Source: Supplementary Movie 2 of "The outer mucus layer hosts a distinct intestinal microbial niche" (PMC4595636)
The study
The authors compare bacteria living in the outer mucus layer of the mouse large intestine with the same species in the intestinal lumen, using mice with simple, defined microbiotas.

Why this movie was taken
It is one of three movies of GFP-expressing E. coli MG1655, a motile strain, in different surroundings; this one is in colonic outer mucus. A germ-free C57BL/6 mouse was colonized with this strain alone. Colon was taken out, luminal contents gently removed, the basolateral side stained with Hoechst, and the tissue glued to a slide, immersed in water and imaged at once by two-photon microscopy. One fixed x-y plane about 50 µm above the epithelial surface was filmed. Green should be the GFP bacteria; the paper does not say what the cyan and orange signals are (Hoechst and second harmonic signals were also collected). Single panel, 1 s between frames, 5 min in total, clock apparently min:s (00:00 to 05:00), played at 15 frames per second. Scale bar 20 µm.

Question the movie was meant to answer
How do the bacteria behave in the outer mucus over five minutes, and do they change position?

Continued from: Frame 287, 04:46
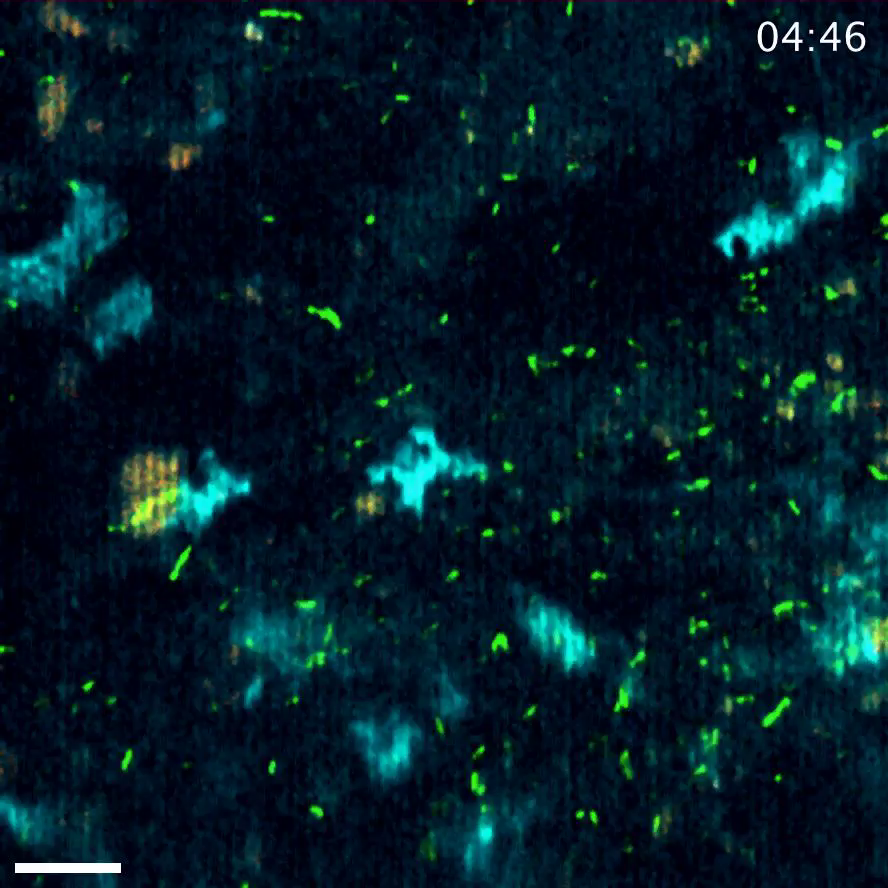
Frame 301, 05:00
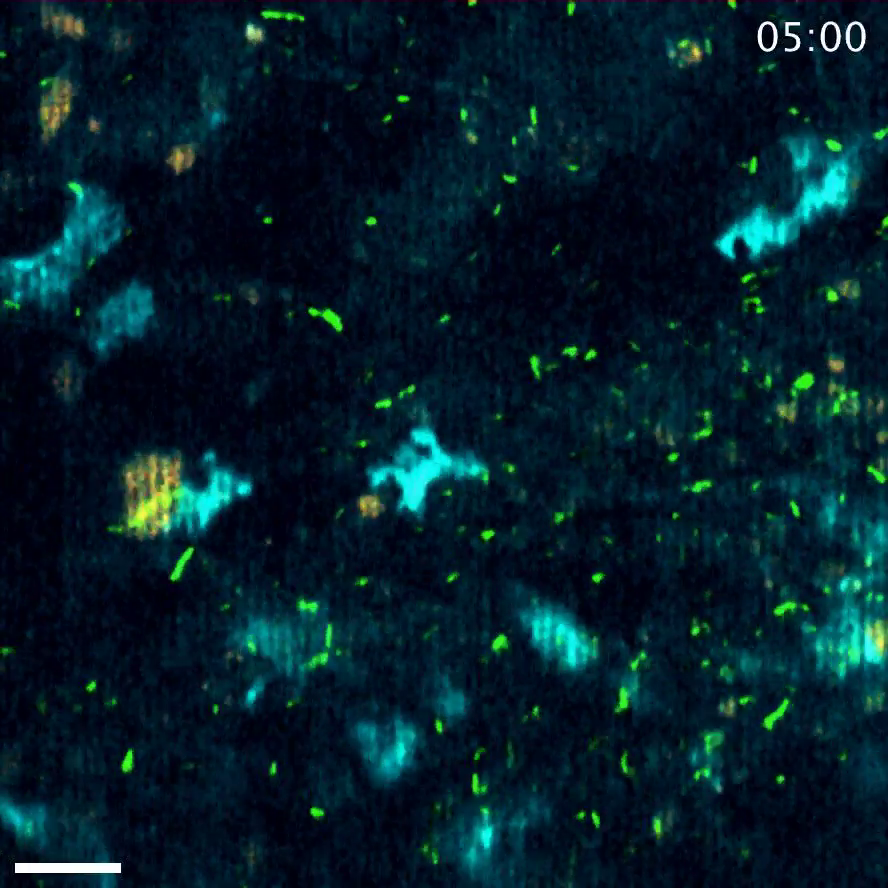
The mucus holds the *E. coli* in place to the end of the five minutes. In these last 14 s, recognisable rods and large bodies move together by only about 0.3 µm, so the quick slip of the previous interval was not a lasting acceleration. The GFP signal levels off at roughly two thirds of its starting visible area. The hooked form, the upright rod beside the diffuse large body and the group beneath the upper large body keep the places, angles and averaged outlines they had at the start.

Across the movie, no recognisable cell swims or changes neighbours. Movement of the whole material accounts for their net displacement of about 2.4 µm. Such restraint could keep *E. coli* near host mucin and slow its mixing with luminal cells, giving mucus residents a distinct environment. In the living colon, the outer mucus is known to entrap bacteria that are then cleared by distal transport [PMC3398881], so a held cell need not be a long-term resident. Excised tissue without normal transport cannot show how long residence lasts, and neither flagellar activity nor the holding mechanism is resolved.

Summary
The outer mucus held *E. coli* MG1655 as embedded passengers. From 00:00 the bacteria lay scattered through the gel, mostly as single short rods or small groups, and recognisable cells kept their neighbours and angles until 05:00 without visible runs. Bacteria and large unassigned bodies moved together by only about 2.4 µm net, far below free swimming or even expected diffusion in water.

That shared movement was uneven. One component ran one way until about 03:10, then came back past its starting level by 05:00, and several quick slips of 0.3–0.5 µm, clearest near 02:40 and 04:45, moved the whole field at once. One-way settling cannot explain this; elastic gel movement or specimen drift fits better. The visible GFP area fell by almost half in the first 19 s, reached about a third by 02:51 and recovered to about two thirds by 05:00. Nearly all cells seen at the low point already had a counterpart at the start, and nearly all that faded brightened again in place, so this was a change of signal rather than departure and return. Partial bleaching may explain the early loss but not the recovery; depth, illumination or reversible GFP dimming could contribute, and the movie cannot separate them. Second-to-second changes in cell outline follow scan striping and do not show rocking. Mesh trapping, adhesion or both could hold the cells, probably with host mucin as the main scaffold.

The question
Over five minutes, most bacteria stay in place relative to the mucus and one another; their small change of position is shared with the surrounding material. The central row of three, the hooked form below the centre and the group beneath the upper large body show this from 00:00 to 05:00. The study's other two movies show the contrast. After 19 s, about 78% of GFP spots in mucus still have a spot within 1 µm of the same place once the shared drift is removed, against about 3% in vitro and 39% in luminal liquid, where some cells also stay put. The positional question is therefore answered clearly for recognisable cells in this plane. The behaviour question is answered partly: flagellar rotation, small rocking and rare fast swimmers could escape 1 s sampling, and the movie alone cannot show why cells are held. *Helicobacter pylori* can be stuck in gastric mucin gel while its flagella still rotate [PMC10673263], so stillness here need not mean inactive motors.

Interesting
1. *E. coli* are much denser in one part of the gel than in neighbouring sparse zones. Local mesh size or nutrients could set this; the pattern is clear here, its cause uncertain. Mucin staining, tracer beads and z-stacks in several mice could test it.

2. A curved GFP-positive streak about 11 µm long persists on one large unassigned body left of centre, and a few rods sit beside others. Bacteria may attach to shed cells or debris, using them as anchors or food. Confidence is low, since overlap in depth or autofluorescence could mimic this. Spectral controls, host-cell markers and 3D imaging would help.

3. Some GFP-positive forms are long: the rod at the far upper edge spans about 8 µm, and the segmented group keeps its length throughout, its beading at 02:51 being a passing effect of dimming and striping. They could be filaments, unseparated daughters or adjacent cells. The elongation is fairly certain, its nature is not. Membrane and DNA stains would resolve septa, and longer imaging would test growth in the gel.

